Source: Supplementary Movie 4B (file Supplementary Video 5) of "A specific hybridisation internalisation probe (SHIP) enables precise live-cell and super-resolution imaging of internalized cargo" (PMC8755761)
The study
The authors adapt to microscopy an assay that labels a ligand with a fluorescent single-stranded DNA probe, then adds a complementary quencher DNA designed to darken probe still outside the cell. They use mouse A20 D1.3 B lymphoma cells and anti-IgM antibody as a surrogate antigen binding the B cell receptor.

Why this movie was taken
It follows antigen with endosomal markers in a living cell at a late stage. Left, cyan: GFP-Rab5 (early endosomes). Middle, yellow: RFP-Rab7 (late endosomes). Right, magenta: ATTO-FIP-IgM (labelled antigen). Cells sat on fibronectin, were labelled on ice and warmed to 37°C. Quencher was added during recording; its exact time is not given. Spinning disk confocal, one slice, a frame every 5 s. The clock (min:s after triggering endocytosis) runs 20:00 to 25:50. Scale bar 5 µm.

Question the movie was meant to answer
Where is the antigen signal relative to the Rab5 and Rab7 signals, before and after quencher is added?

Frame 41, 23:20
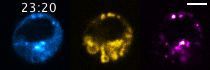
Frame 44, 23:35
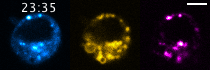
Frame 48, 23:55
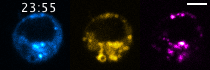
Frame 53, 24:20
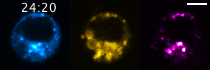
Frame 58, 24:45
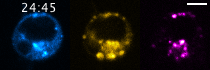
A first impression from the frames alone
A nearly stationary antigen body seems to lose its Rab5 peak while keeping its antigen. Frames: around 23:10-23:20 the brightest perinuclear antigen coincides with a distinct Rab5 spot. From about 24:00 the strongest Rab5 peak lies over a dimmer antigen neighbour, roughly 1.5 µm away at 25:00 and 25:50, while the brightest antigen stays over the Rab7 slab. Established knowledge: Rab5 is replaced by Rab7 as endosomes mature. Inference: this may be a slow local maturation. The notes looked for handover on mobile carriers and recorded this only as a snapshot at 25:05. The Rab7 slab is too merged to show Rab7 gain on this body, and a Rab5-bright neighbour or a depth change could give the same pattern.

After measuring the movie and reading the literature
One still antigen body partly loses Rab5
In 1 cell, 1 antigen-filled body beside the nucleus stayed almost still and kept its antigen while its early-endosome marker Rab5 fell by about half and then partly returned; the cause cannot be told from a single optical slice.

The test that would decide the cause, a z-stack with Rab5, Rab7 and antigen, does not exist, and the one maturation test available, Rab7 gain, came out negative. What follows rests on 1 body, 1 event, 1 cell.

The brightest perinuclear antigen body can be followed as one object through frames 34-71: it drifts about a micrometre and no other antigen peak comes within five pixels. Its antigen stays level, including the unclipped rim. Its local Rab5 contrast falls from 55 at 23:10-23:20 to 16 at 24:35-24:45, then recovers to 31. Three readouts agree, and subtracting a synthetic spot shows the measurement detects such losses. Among 5 trackable Rab5 spots this one falls most, to 0.36 of its best level against 0.52-0.84. With autocorrelation respected the trend is modest, p 0.01-0.04, in a window picked for the effect.

The first reader's picture needs two corrections. The neighbouring Rab5 body was already brighter before 24:00, so the maximum did not move; the published 23:00 panel shows this too. And the loss is not clearly permanent: the fitted amplitude is back within its frame 42-50 range by 25:50, and it had swung as widely before.

Textbook maturation pairs Rab5 loss with Rab7 gain. Rab7 was high at the start and shows no net rise. It dips with Rab5 around 24:10-24:45, near the nuclear edge, suggesting a depth or shading contribution; then it recovers fully and Rab5 does not. The Rab5 peak dims in place, with no departing spot within 8 pixels, which argues against sideways departure and leaves axial overlap (about 50%) and true Rab5 release (about 35%). A second antigen body gains Rab5 late, so overlap changes both ways.

In the other movies there is no secure repeat. Movie 5 has one similar but crowded, focus-unsafe fall; movie 4A has one eligible track and no such loss.

The paper reports colocalisation only. Fig. 4B circles this body at 23:00 and stops before the change; Figs 2 and 3 do not address it; Fig. S4 could not be opened. Gradual Rab5 release from cargo-bearing Rab7-positive bodies is known from tracked dengue particles. What is left as new is one B-cell antigen example with partial Rab5 return, cause untested.

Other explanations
(1) Rab5 released from this body's own membrane, about 35%. For: gradual, in place, no departing spot, antigen kept, Rab7 recovers without Rab5. Against: partial return and large earlier swings. Strictly one-way maturation within the movie, a subset, about 10%: no net Rab7 gain, Rab7 already high.
(2) Lateral departure or splitting off of a Rab5 endosome, about 7%: searched for and not found, though the neighbour 1.5-2 µm away could hide a merger; its Rab5 did rise from about 150-160 to about 190 at frames 59-60.
(3) Random fluctuation, object swap or residual measurement error, about 8%. For: surrogate p only 0.01-0.04 and a selected window. Against: five-spot comparison, isolated track, three readouts agree.
(4) Bleaching: flat GFP mean, excluded as main cause.
(5) Antigen loss hidden by clipping: unclipped wing flat, unlikely.

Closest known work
Nearest: PMC2592694 (opened in passages), single dengue particles tracked with Rab5 and Rab7. Same: Rab5 leaves a Rab7-positive body that keeps its cargo, by gradual release (about 70%) or by splitting off. Differs: virus cargo, another cell type, many tracks, clear Rab7 acquisition. Left as new: only one example with anti-IgM antigen in a B cell, with partial return of Rab5.
PMC10649364 (opened in passages): same laboratory and cell line; says perinuclear antigen clusters carry mixed early and late markers. No Rab5 loss at one body in passages read.
PMC8635980 (opened in passages): Rab5-to-Rab7 conversion on enlarged HeLa endosomes; notes that dense perinuclear endosomes are hard to follow.
PMC7194439 (opened in passages): EEA1 vesicles fuse with EGF vesicles into hybrids with separate domains, which makes a domain or contact reading plausible.
PMC7239660 and PMC11914609: abstracts only.

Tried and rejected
Object swap in frames 34-71. Bleaching. Neighbour bleed-through. Small channel offset (maximum within 2 px). Lateral departure of a visible Rab5 spot: none found. Rab7 gain: rho 0.29, p 0.10, no net change. Ordinary p values: replaced by AR1 surrogates, 0.01-0.04. Top-of-cell spots as registration control: offsets mostly 0-1 px, but not one tracked object, weak support. First-reader claim of a Rab5 maximum moving at 24:00: rejected.

